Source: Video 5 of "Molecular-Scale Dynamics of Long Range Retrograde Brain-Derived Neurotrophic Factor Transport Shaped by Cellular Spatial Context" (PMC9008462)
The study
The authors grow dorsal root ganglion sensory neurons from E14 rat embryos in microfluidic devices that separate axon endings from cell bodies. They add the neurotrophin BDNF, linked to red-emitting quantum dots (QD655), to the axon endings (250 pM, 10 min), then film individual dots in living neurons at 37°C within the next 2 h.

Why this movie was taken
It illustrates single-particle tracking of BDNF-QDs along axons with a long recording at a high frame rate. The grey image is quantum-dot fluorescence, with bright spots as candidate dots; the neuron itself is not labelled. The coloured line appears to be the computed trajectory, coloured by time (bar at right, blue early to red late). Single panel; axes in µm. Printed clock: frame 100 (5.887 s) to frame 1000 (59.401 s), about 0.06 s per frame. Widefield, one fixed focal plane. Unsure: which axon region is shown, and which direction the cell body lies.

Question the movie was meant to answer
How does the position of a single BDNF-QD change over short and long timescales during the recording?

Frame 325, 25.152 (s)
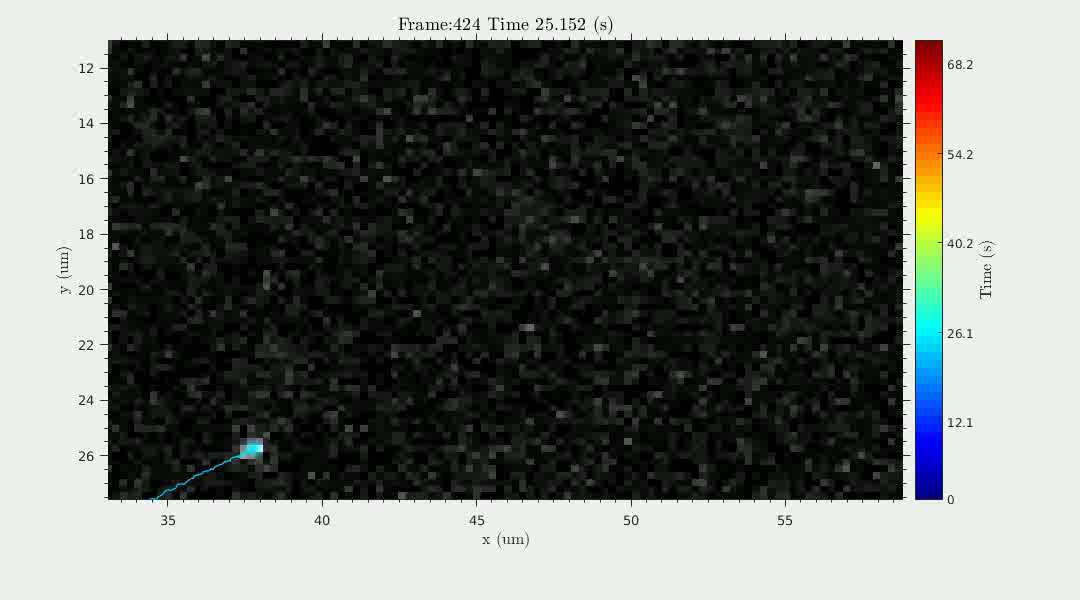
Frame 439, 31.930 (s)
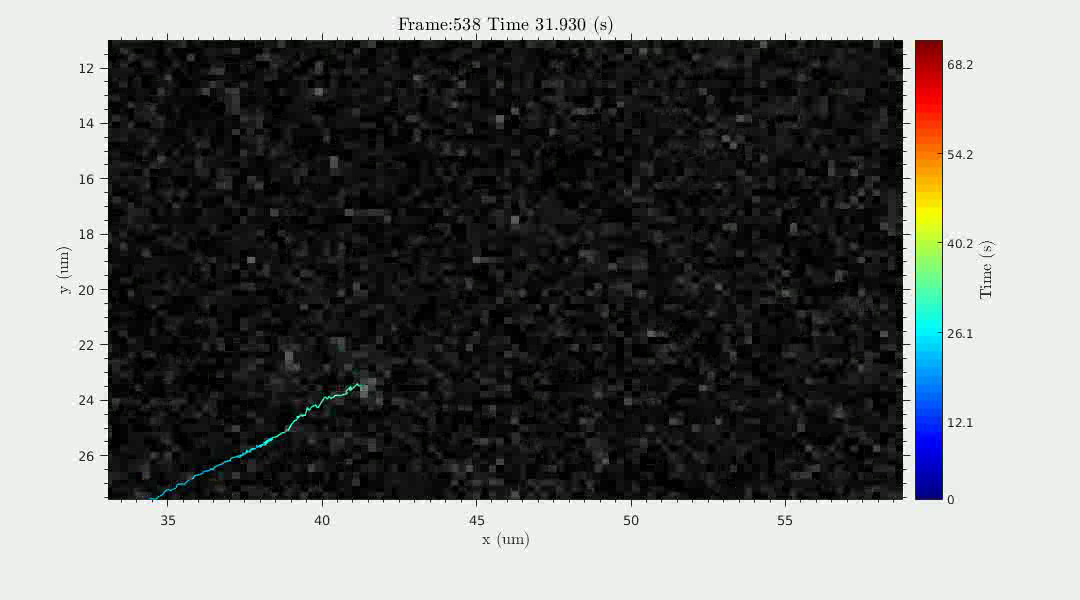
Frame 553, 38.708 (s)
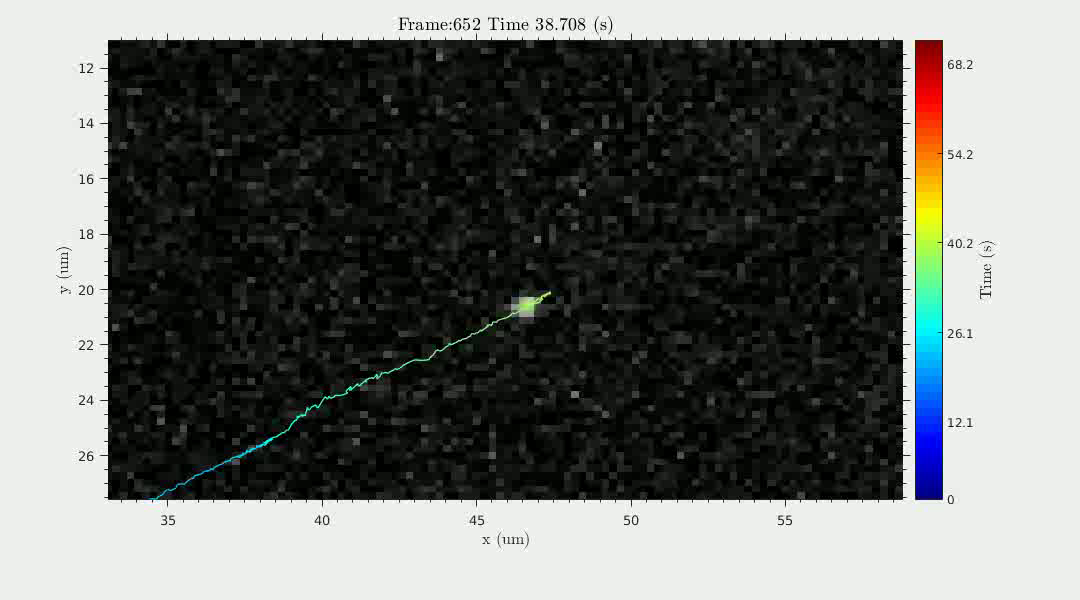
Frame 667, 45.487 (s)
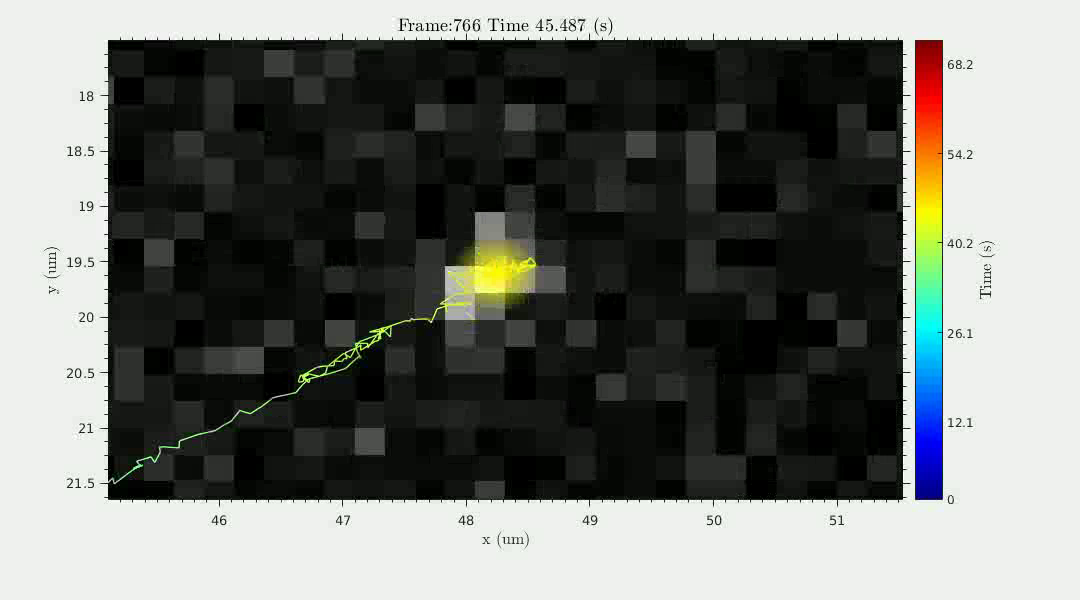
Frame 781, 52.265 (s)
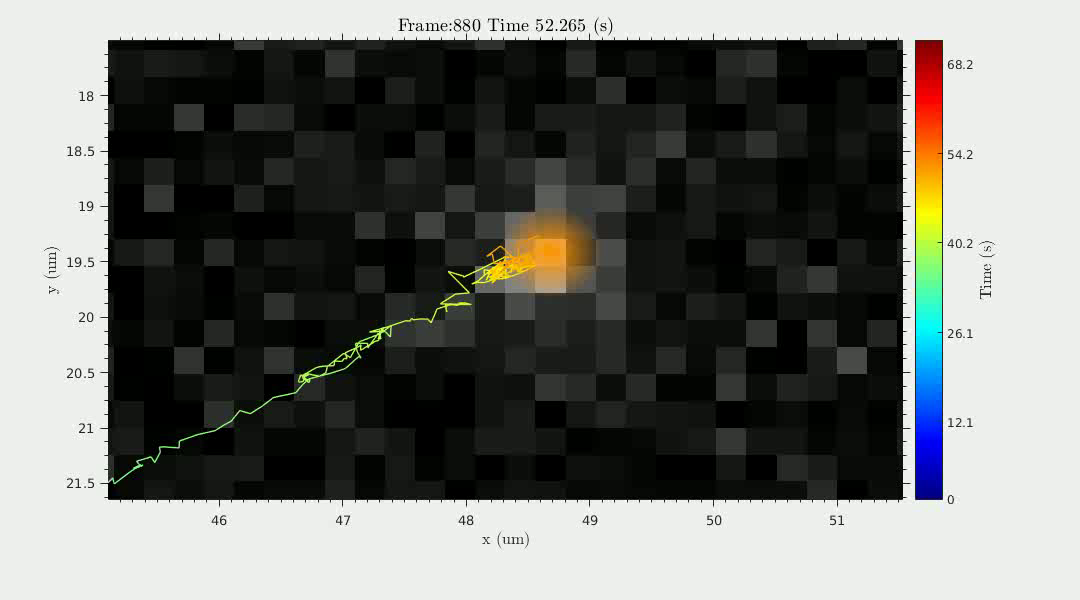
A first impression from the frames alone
Largest reversal, retraced along nearly the same narrow lane. Seen: after a roughly 2 µm/s advance and a hesitation, the bright dot moves 0.8-0.9 µm backward at a little over 1 µm/s for about half a second, then returns. The backward and forward passes form a thin lens no more than 0.1-0.2 µm wide. Known: recoil of tethered endosomes after dynein release is reported as much briefer (about 0.15 s, PMC4674899). Inference: the cargo stayed bound to one microtubule or bundle while an opposing motor, probably kinesin, pulled it. A compliant axon or a cargo dragged by a moving neighbour could also explain it.

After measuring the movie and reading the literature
Axonal cargo briefly backs up, then resumes travel
A single growth-factor particle travelling along a nerve fibre slowed, slid back about three quarters of a micrometre along its own path in a little over half a second, paused, then moved forward again, which is a known habit of such cargo.

What could not be tested comes first. No motor was inhibited, no microtubule or axon is labelled, and only every second frame was available. The one mechanistic test possible, the speed profile, came out slightly against motor pulling.

The event itself is real: one reversal in one track. The cargo advances at 1.7-1.8 µm/s, slows to about 0.5 µm/s, moves back 0.76-0.79 µm between about 38.0 and 38.7 s, stalls for half a second, then moves forward at 0.7-0.8 µm/s. Raw spot and overlay agree, the dot stays lit, and noise is 0.04 µm. It is the largest of seven drawdowns in frames 311-823, and other flat-view frames reach at most 0.31 µm; the tilted section was not measured. A dim object elsewhere in the view did not move with it, so the field did not shift. Local movement of this axon is untested.

The retrace is tight: the three passes differ by about 0.05 µm sideways, near the noise. The drawn lens is therefore not evidence of two tracks, and one microtubule, neighbours in a bundle or a narrow axon would look alike.

On cause, the mean backward speed of 1.15-1.21 µm/s suits a motor. But early steps are faster than later ones, and an exponential fits slightly better than constant speed. Simulated constant-speed runs give such a preference in 6-9% of trials, decays in 59-69%. Against recoil, published tether jumps are faster and quantum-dot endosomes rarely show them. I put motor pulling at about 45% and recoil at about 35%.

It repeats clearly in 1 of 4 other movies opened. In Video 3 one of eight tracks pauses for about 2 s, runs back about 2.9 µm in about 0.9 s along its line, and returns. Video 2 excursions do not exceed its stationary-dot noise. Video 6 excursions of 0.35-0.89 µm could be swaps between paired dots.

The paper calls reversals rare, with two cases reported for microchannels, and does not describe this one. Fig. 4 scores 0 of 416 dots in the cell-body-compartment axons as back-and-forth, Fig. 6 reports unsigned net speeds, and Fig. 7 plots backward excursions in pairs and a triplet without naming them. Two clear events in selected examples cannot contradict 'rare'.

The motif is already established: retrograde cargo in rat DRG axons shows a short pause followed by a rapid reversal on the same track (PMC11785820). What remains is an ordinary instance with BDNF-QDs at lower resolution.

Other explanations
1. Elastic or viscoelastic recoil after motor release, about 35%. For: an exponential (0.17-0.21 s) beats a constant-speed ramp by 1.7-3.1 AIC units; simulated ramps reach this in 6-9% of trials, simulated exponentials in 59-69%; the slowing before the jump resembles load. Against: few points, weak preference, a motor that slows would look the same; published tether jumps are faster (peak about 6 µm/s for one dynein, up to 100 µm/s) and QD endosomes rarely (<6%) show them.
2. Drag by a moving neighbour, or local movement of this axon, about 15%. Axon unlabelled and no other object on it, so untested. Whole-field or stage movement is excluded: a dim object elsewhere did not shift with the QD.
3. Diffusion while detached, below 5%: the other measured drawdowns are at most 0.31 µm.
4. Tracking artefact, below 2%: raw spot and overlay agree and the QD stays lit.

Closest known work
PMC11785820 (opened by passages) is nearest: retrograde cargo in rat DRG axons in microfluidic devices shows 'frequent motion reversals', including a short pause followed by a rapid reversal on the same track, and switching to a microtubule ~100 nm away. Same: cell type and motif. Differs: WGA-linked upconverting particles, nm/ms resolution, speeds 2.81 (retrograde) and 5.06 (anterograde) µm/s.
PMC4674899 (opened by passages): stall then recoil of retrograde endosomes parallel to the microtubule, mean jump 0.54 µm, perpendicular displacement 20-30 nm, occasional kinesin-driven reversals. Differs: laser-induced tether, other nanoparticles, faster recoil.
PMC4735336, PMC6385319, PMC3986401: not opened (titles and openings only).
Left as new: only that one BDNF-QD in this dataset shows it, at lower resolution.

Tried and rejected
First disk tracker locked on to an old knot in the line at x = 38.2; replaced. Video 2 digitising mixed hues and its noise equals the excursions: withdrawn as a repeat. Video 6 excursions are real in the plot but may be identity swaps: not counted. Several Video 3 frames locked on to the line tip or another spot; only consistent runs used. The velocity test leans to decay, against motor pulling, without settling it. The lens as two microtubules is not resolved. The dim object in a check has scatter of about 0.1 µm and jumps at its faintest frame (567).

